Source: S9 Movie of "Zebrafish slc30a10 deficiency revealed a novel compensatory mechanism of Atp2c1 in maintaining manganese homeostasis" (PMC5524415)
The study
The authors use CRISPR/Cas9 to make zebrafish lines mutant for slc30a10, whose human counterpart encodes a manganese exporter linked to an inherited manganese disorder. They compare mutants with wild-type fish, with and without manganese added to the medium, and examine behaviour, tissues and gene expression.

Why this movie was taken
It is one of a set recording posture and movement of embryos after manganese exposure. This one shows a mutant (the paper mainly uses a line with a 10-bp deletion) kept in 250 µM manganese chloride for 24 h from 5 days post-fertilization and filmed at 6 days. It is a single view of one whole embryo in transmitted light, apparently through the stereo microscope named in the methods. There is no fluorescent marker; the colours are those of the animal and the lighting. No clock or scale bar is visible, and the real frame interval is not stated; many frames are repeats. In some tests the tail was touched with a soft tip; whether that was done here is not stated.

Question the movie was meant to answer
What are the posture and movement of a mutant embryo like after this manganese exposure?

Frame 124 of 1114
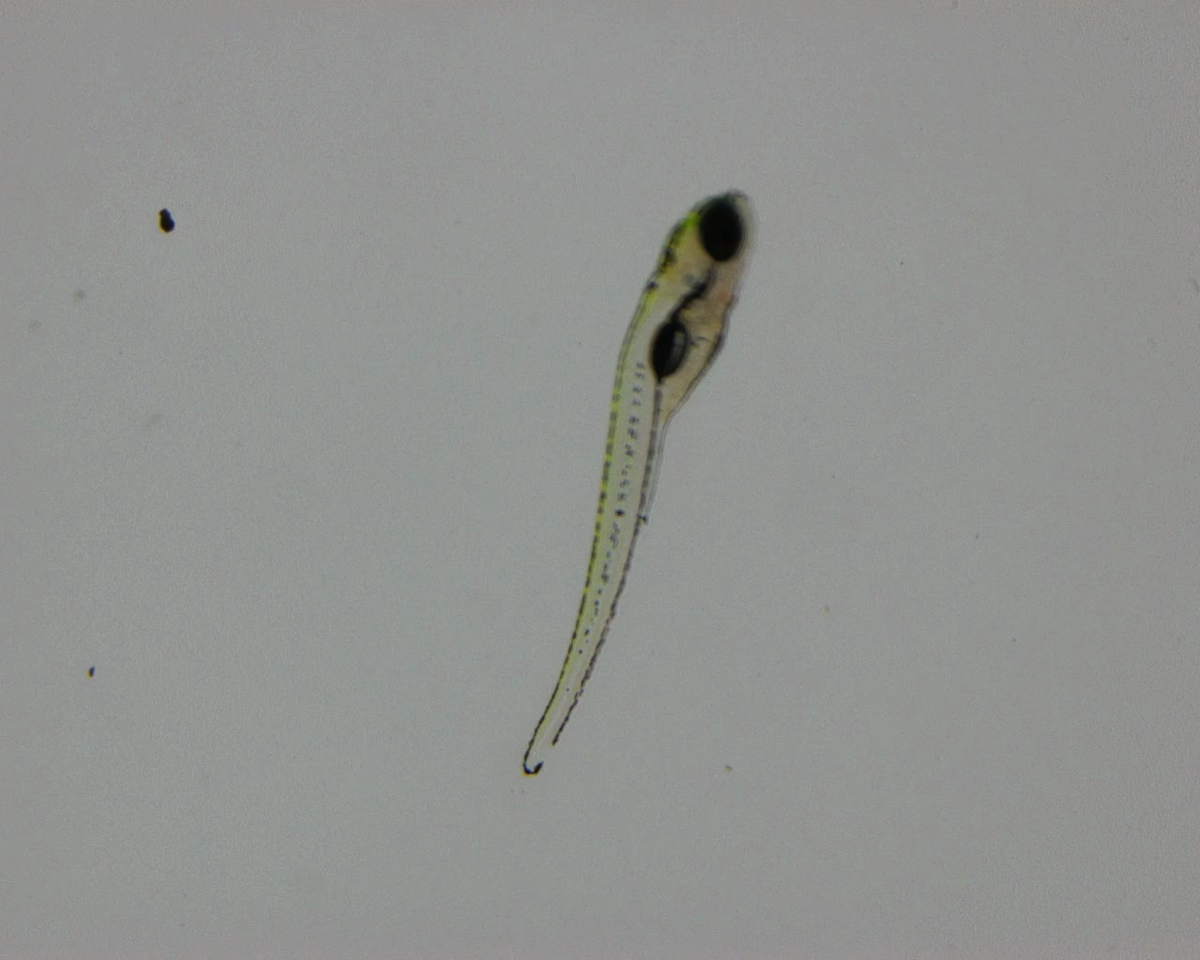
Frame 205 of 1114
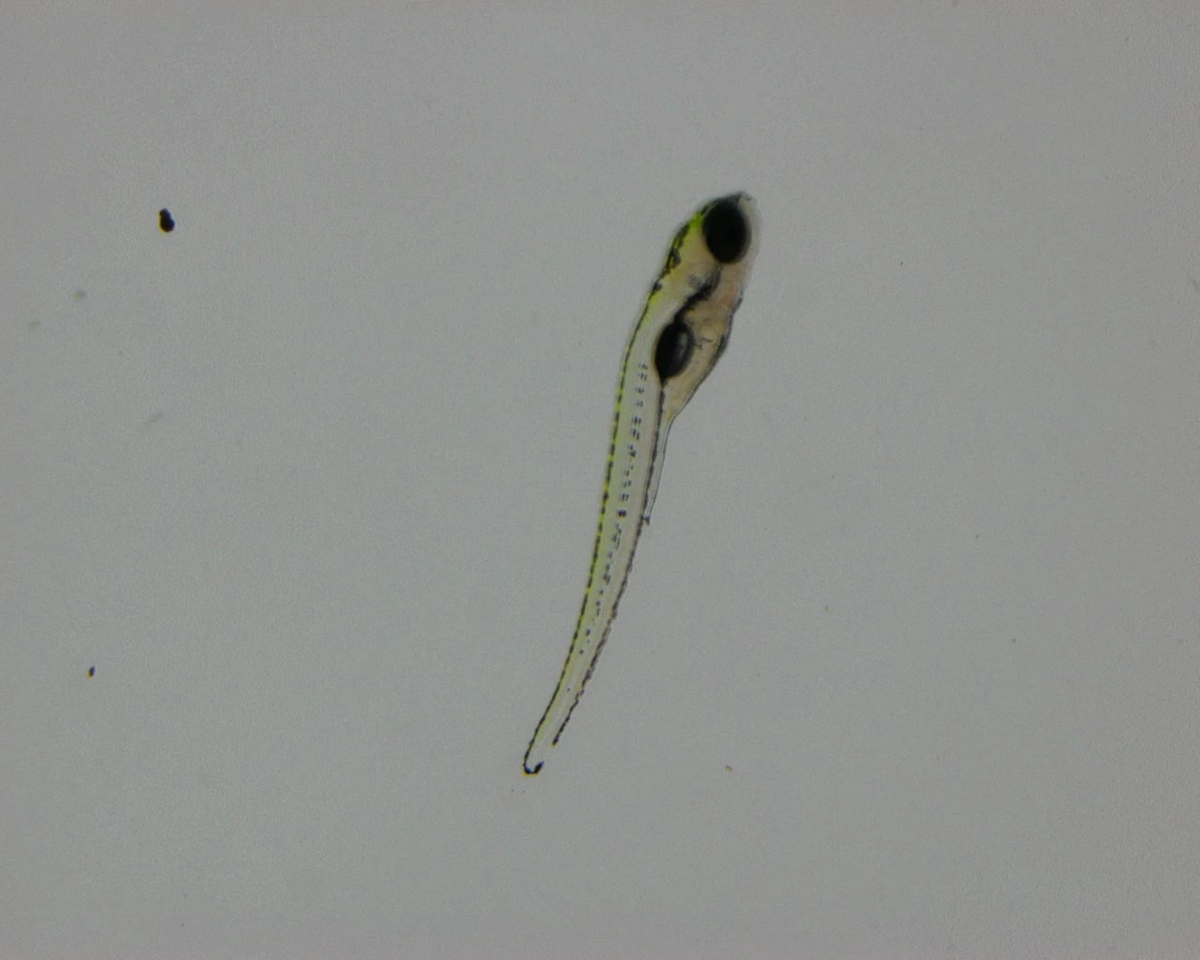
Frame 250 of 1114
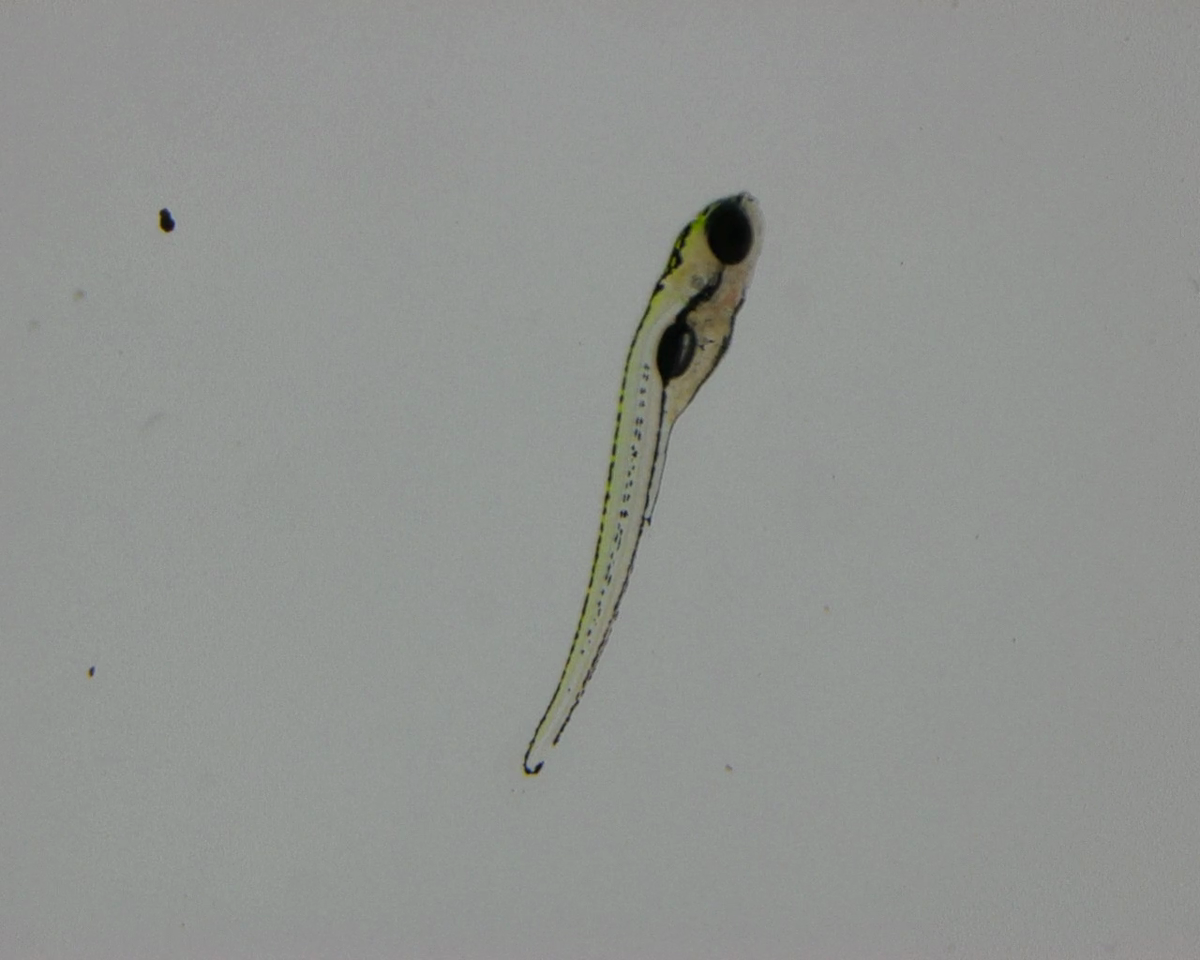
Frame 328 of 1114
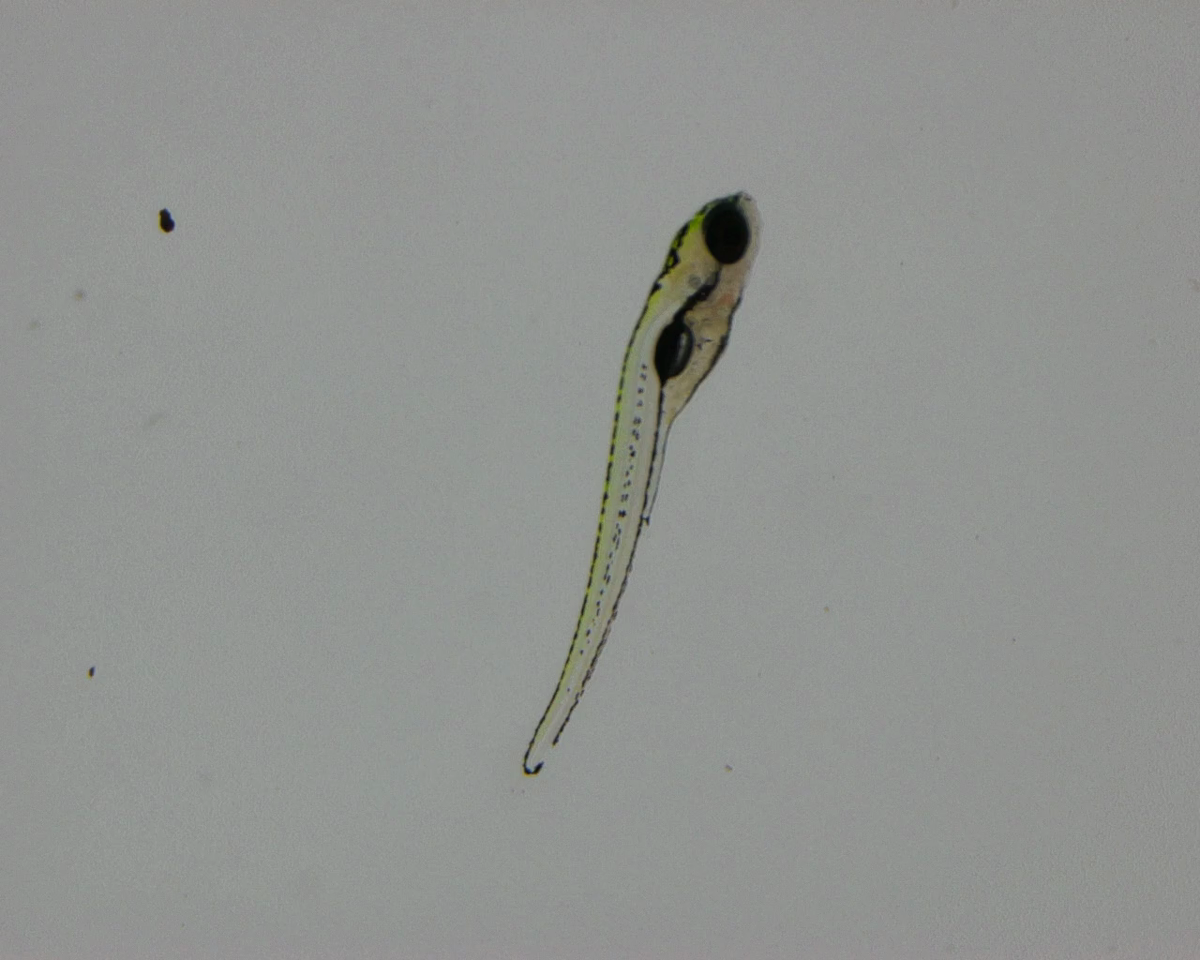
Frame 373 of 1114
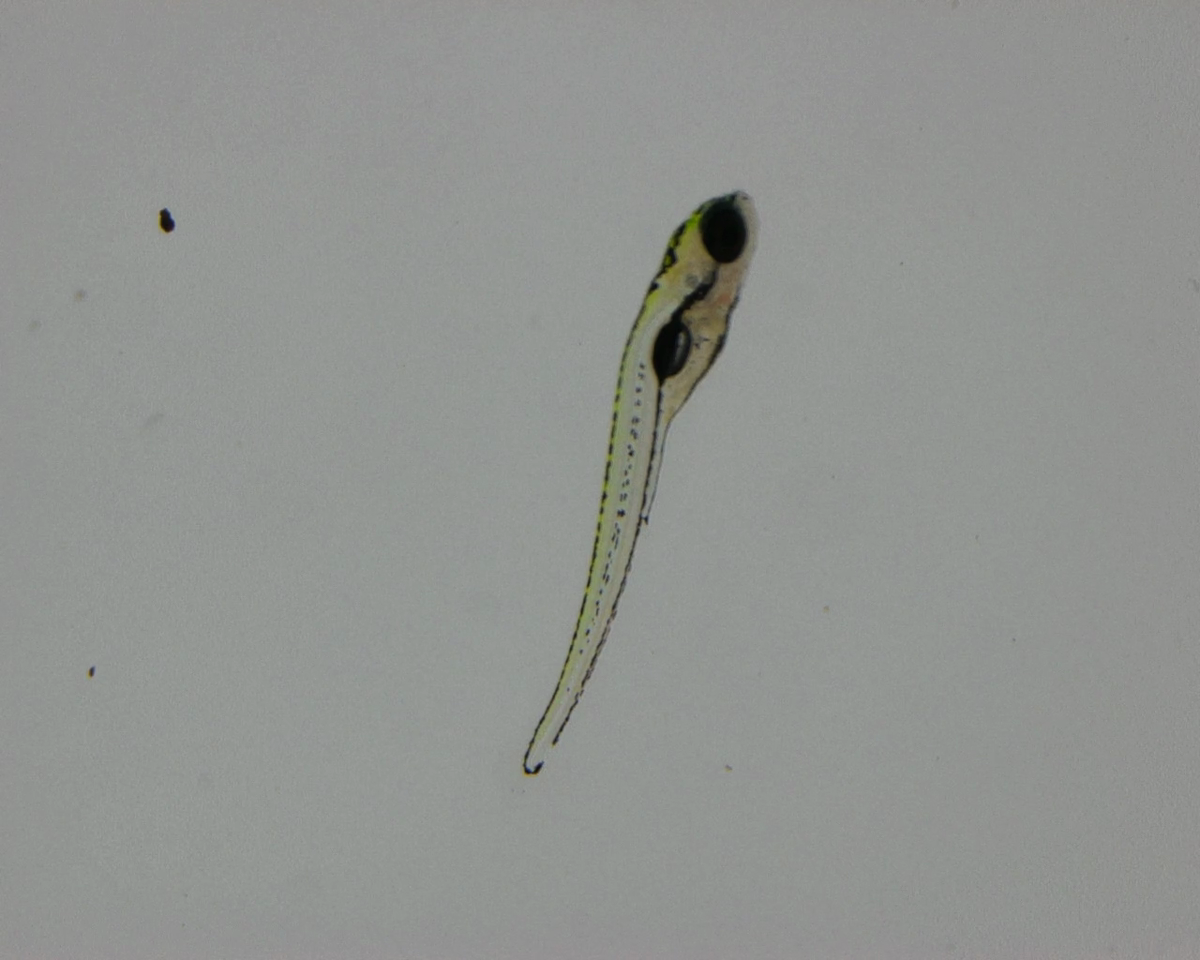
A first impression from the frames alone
Split outlines suggest several fast oscillations within a single exposure. Seen: at the jerks the back stripe appears as separate parallel outlines and not as one even smear, while dish particles and the tail tip stay sharp. The splitting is wider than the net shift. Inference: an oscillating body spends most time at its turning points, so a doubled edge is what a tremor faster than the picture rate would leave. A larva moving in water should be strongly damped, so repeated swings need continuing drive and not one nudge. Blending of source pictures during video conversion could also double edges, and is the main alternative.

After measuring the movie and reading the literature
Doubled fish outlines come from camera frame averaging
The split outlines of the shaking larva need no fast swings within one exposure: each recorded picture is about half new image and half the previous picture, and similar ghosts trail behind a hand-held probe and wild-type fish in two other movies.

Two tests the question needs could not be run: the original camera file and high-speed filming are unavailable. What follows comes from the published movies.

The S9 larva lies on its side with a still tail tip and a rocking head and trunk. At larger jerks the back stripe does split into two outlines while dust remains sharp. The observation is real. The inference of several fast swings within one exposure is not supported.

The file contains 99 different pictures held for 10-12 frames each. I straightened the back stripe and asked whether each blurred picture is the previous picture plus one sharp copy. In 50 of 50 blurred pictures this at least halves the misfit and beats the median random picture. The share of the previous picture is 0.4-0.6 in 34 of 50, and in 12 of 14 at keyframes, where compression residue cannot carry over. Of 51 split pictures, this model beats sinusoidal blur in all 51 with a free share and in 44 with the share fixed at one half. Subtracting the previous picture leaves one outline in most cases: poorly fitted profiles fall from 64 to 11 of 98.

The clearest control is not alive. In S10 the withdrawn probe leaves a ghost whose darkness runs 50.3, 25.8, 12.7, 6.4, one half per picture. The larva's old position also lingers. In S7 the probe and wild-type fish are multiplied. I saw such ghosts in two of five other movies; the automated ratio was unreliable outside S10, and 0.17 in S8.

Some results go against a simple 50% filter. The next picture fits as well or better in 11 of 50; the share exceeds 0.6 in 16 of 50; seven non-key split pictures prefer smear to a fixed half share. Keyframe 819 prefers smear even to the free share, and 125 is a tie. Codec residue and ordinary motion blur are probable reasons, but that is inference. So is the place where the averaging was applied; no mention was found in the paper.

Splitting exceeds net shift where the body goes out and comes back over successive pictures, as at 125 and 853. No driven oscillation within an exposure is needed.

What remains is picture-to-picture rocking, median step 2.1 px after correction, compatible with the tremor the authors name. Whether it is actively driven, and how fast, is untested. None of the opened figures (Fig 2, 4, 5, S1, S3) plots it. The useful lesson is to avoid reading frequency from single pictures of S9 or S10.

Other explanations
1) Several oscillations within one exposure: 0.03 as the main cause. Against: loses to the free-share model in 51 of 51 split and 68 of 69 top-band blurred pictures. For: frame 819; the seven pictures above; at 125 sinusoidal smear (2.08) equals the free-share model (2.04) and beats fixed 0.5 (2.91), and the subtracted 125 still fits best with 1.75 px half-width. The test would detect 2-3 px swings (simulated misfit 8.2-13.9) but miss 1 px (2.6).
2) One fast step within an exposure: 0.02. Fits 193 alone, not the fading ghosts at 205 and 865.
3) Codec residue: 0.02 as main cause; doubling is strong at keyframes 125, 193, 853, 1079. Likely contributor in non-key pictures.
4) Blending with the next picture: 0.01; worse in 39 of 50. Backward blending at export is a form of the favoured explanation.
5) Dish or stage vibration: excluded by sharp static dust.

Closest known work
PMC5524415 (source, opened by keyword): names the tremor; gives no frequency and no note of ghosting. PMC4213728 (opened by keyword): Mn-treated wild-type zebrafish larvae float on their sides, move little and circle; uses high-speed videography; in the passages read tremor is named only for humans. PMC6737613 (opened by keyword): temporal averaging in fluoroscopy causes motion blur; same kind of artefact, different instrument and filter. Left as new: no biology, only the warning that S9 and S10 carry about 50% of the previous picture.

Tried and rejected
As main cause: codec residue, next-picture blending, uniform smear, sinusoidal smear, stage vibration. No tremor frequency is claimed: the strongest peak, 0.408 cycles per picture, may be aliased and S9's true interval is unknown (S4's clock steps 0.11-0.12 s per picture, a check, but need not apply). Tests that could not be run: profiles from the original camera file and high-speed filming. Side note: S6 (captioned 150 uM) and S9 (250 uM) share four specks offset by about (64,95) px, with a similarly placed larva: apparently the same dish field, perhaps the same larva. Identity is not proven, and S6 is not counted as independent.

